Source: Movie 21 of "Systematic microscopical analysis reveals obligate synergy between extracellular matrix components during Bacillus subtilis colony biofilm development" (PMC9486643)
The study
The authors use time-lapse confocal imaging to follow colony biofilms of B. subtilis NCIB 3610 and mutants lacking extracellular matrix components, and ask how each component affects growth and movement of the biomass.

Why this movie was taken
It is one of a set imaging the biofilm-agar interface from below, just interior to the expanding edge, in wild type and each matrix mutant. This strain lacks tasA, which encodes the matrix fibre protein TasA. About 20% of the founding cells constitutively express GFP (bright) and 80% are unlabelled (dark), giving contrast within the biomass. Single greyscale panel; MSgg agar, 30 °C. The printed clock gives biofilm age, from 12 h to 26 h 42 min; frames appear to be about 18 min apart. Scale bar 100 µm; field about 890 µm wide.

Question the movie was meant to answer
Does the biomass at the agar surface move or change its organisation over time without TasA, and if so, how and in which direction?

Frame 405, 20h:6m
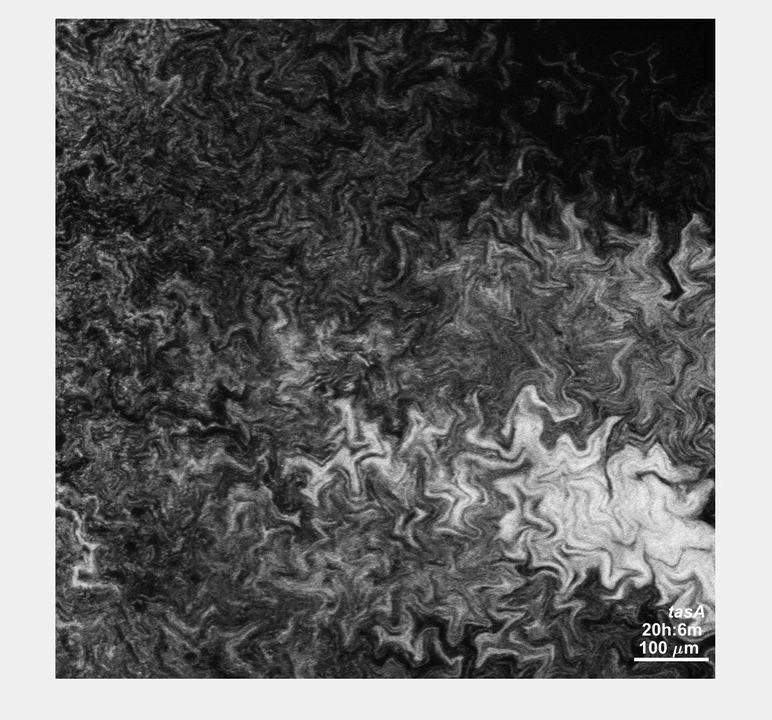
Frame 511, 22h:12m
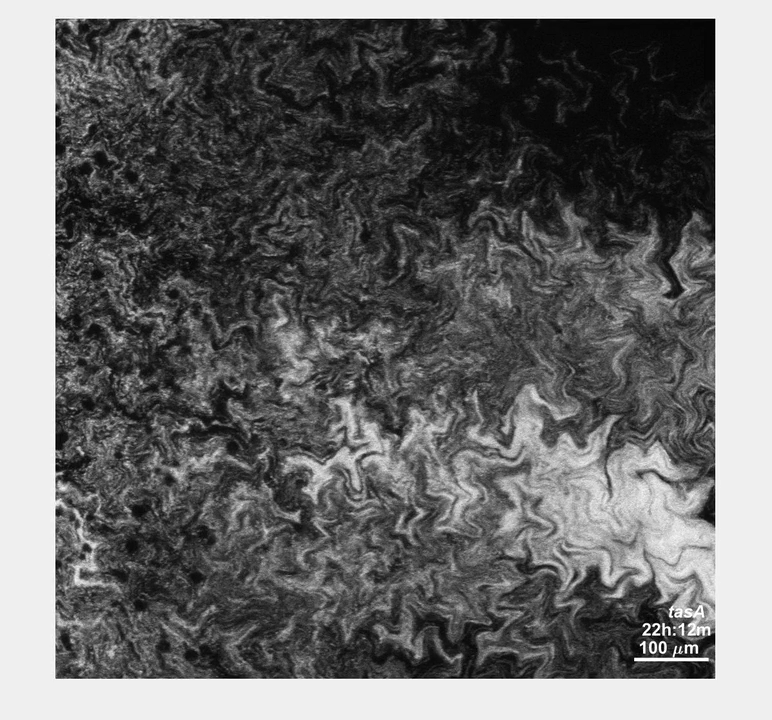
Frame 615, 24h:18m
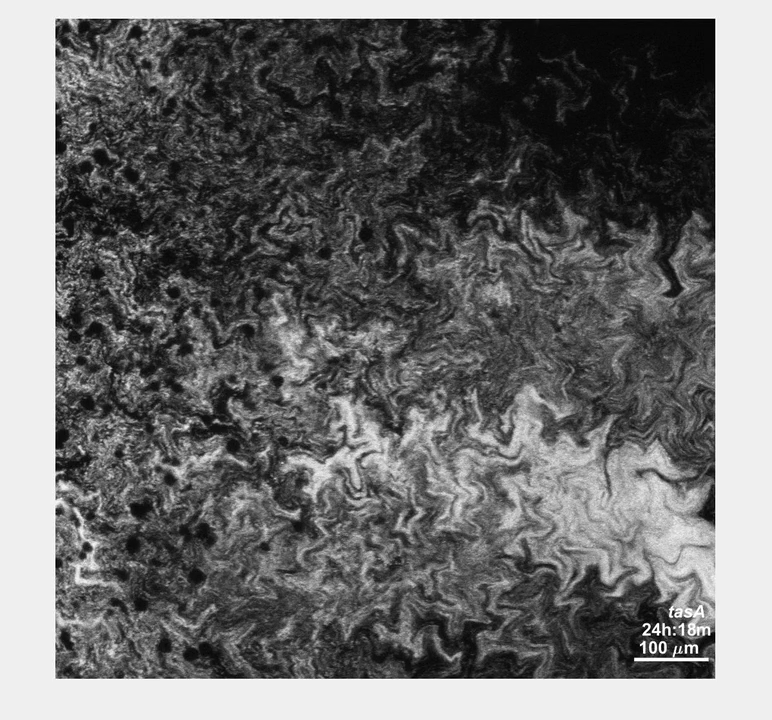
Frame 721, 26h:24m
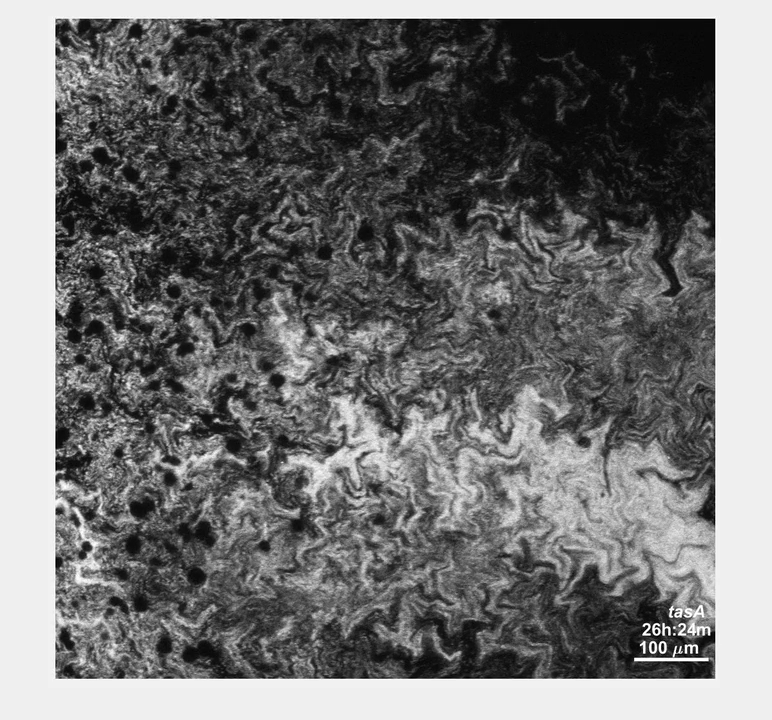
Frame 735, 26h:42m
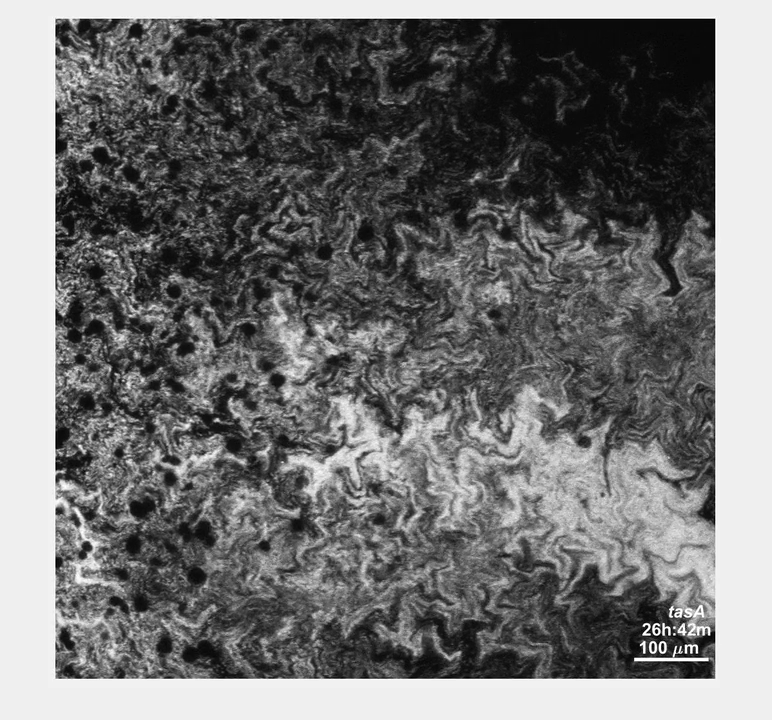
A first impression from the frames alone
Persistent rounded gaps open and widen inside a mechanically locked layer. Seen: faint spots darken, round up and widen in place from about 18 to 19 h, reaching roughly 20 µm, while surrounding folds stay in register and strands between them brighten. They appear progressively toward the younger-looking side, and they do not close. Inference: widening without displacing neighbours suggests loss from the imaged plane (lifting over fluid or gas, local lysis, or cell departure) rather than an object pushing in the plane. Known from the notes: similar gaps occur in this study's sipW and tapA movies, so the cause is probably not specific to lack of TasA. The background does not describe these gaps.

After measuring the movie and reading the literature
Round dark gaps grow beneath three matrix-mutant biofilms
In one agar-side movie each of Bacillus subtilis biofilms lacking TasA, TapA or both, round spots roughly 12-28 micrometres wide (sizes from the tasA movie) turn black after about 18 hours; in the tasA movie they widen without closing and start earlier on one side, but whether cells died, left, or were hidden by a solid or a bubble is untested.

The tests that would name the cause (a depth view, a death stain, reflection imaging and a matched wild type) could not be run here. What follows is an observation in three mutants, one movie each, with a ranked but untested list of causes.

Seen from the agar side, the tasA mutant starts as a continuous carpet of folded cell chains. From about 18 h small spots dim, round up and go black. A fixed shape rule found none at 15.7 or 18 h, 12 at 22.3 h and 29 at 26.7 h; 29 of 29 final sites were not dark at 18 h. In 29 followed spots the centre fell from 1.04 to 0.10 of its surround while matched random sites stayed near 1.05-1.08; final median radius was 8.6 um, none closed, and onset came later toward the right (rho 0.51, p=0.005). Final size did not vary with position (p=0.46), and the dim upper right is under-counted, so the spread is better supported by timing than by counts. The layer is not strictly locked: tissue near and far from spots shifts about 7-8 um.

The same rule finds 14 discs in tapA and 12 in tapA tasA, none at 18 h, mostly on the left. It finds none in the tasA movie inferred to be air-side, but that movie is dim and the absence is weakly tested. Wild type and bslA from the agar side were not opened, so no link to matrix loss is claimed.

The images are maximum projections, so black means no strong signal from any imaged depth: cells are gone, dark or hidden. A simple lift within the stack should still glow. Slow dimming of some initially bright sites, no rim pile-up and no detected push lean toward lysis or departure (40%). The push test is weak: 0.5 +/- 0.5 um observed against 1.2 um recovered from a simulated push. An opaque grain against the layer fits nearly as well (25%); one touching pair kept its notch, which is unlike merging bubbles but is a single example. Known calcium mineral is reported later. A gas or fluid pocket gets 20%.

The source text and legends read describe channels and swimmers in wild type and bslA and mention no round gaps here; Fig. 1 is too coarse, and Figs 2-7 were not opened. Five searches found no report. The feature is real and repeats in three of three agar-side mutant movies examined; its cause is open. The deposited raw stacks are the first place to look.

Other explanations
1. Opaque or scattering solid (such as a mineral grain) growing at the interface and hiding cells, about 25%. For: round, never shrinks, touching pair keeps lobes (1 example), and a hidden layer needs no displacement. Against: reported calcium mineral in B. subtilis colonies was discernible within 2 days or later (PMC5515261) or examined at 9 days (PMC7524977). The 5 um edge places a blocker within roughly 20 um of the cells (inference from NA 0.3). Untested: reflection or birefringence.
2. Gas or fluid pocket under or in the layer, about 20%. For: round, persistent. Against: a layer lifted within the stack should still show in the projection unless light is refracted away or the layer leaves the stack; one touching pair did not round up. Untested.
3. Unlabelled or motile cells replacing labelled ones, about 10%. Against: some initially bright sites go fully black, no bright swimmers seen; the source says channel architecture is lost in these mutants.
4. Focus, bleaching, scaling or a fixed optical defect, about 5%. Against: matched random sites do not dim; 29 of 29 sites were not dark at 18 h; onsets vary.

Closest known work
Nearest opened: PMC9486643 (the source): same movies, reports fluid cavities and swimmer-filled channels in wild type and bslA; what is left as new is round, widening black spots in one tasA, one tapA and one tapA tasA agar-side movie. PMC5515261 (passages opened): mineral in B. subtilis colonies including tasA, within 2 days to weeks; differs in timing, scale and most of the media; a possible cause, not the observation. PMC7524977 (passages opened): rounded calcite composites on high-calcium agar at 9 days; similar shape, different strain and conditions. PMC7823598 (passages opened): topography of the B. subtilis biofilm-agar face, channels and filaments in mature colonies; no such discs in the passages read. Listing only, not opened: PMC13343845 (cannibalism and lysis in B. subtilis biofilms) and PMC6533293 (buckling and defects in chaining B. subtilis).

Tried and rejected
Global dimming, focus or bleaching: rejected by flat random-site ratios. Pre-existing dark patches: 29 of 29 sites not dark at 18 h. A loose ring detector marked many natural dark folds and was dropped. Growth law: not discriminating. Push test: no push seen, but the positive control recovered only 1.2 um, so no rejection. Spot size versus x: no relation. Checks returned nothing, a check only pictures; a check stopped after two movies and was replaced by 39, whose slightly coarser background gave 28 instead of 29 (tasA) and 14 instead of 13 (tapA). Segmented centres shifted about 3 um from 22.5 to 26.7 h, which may be tissue drift.

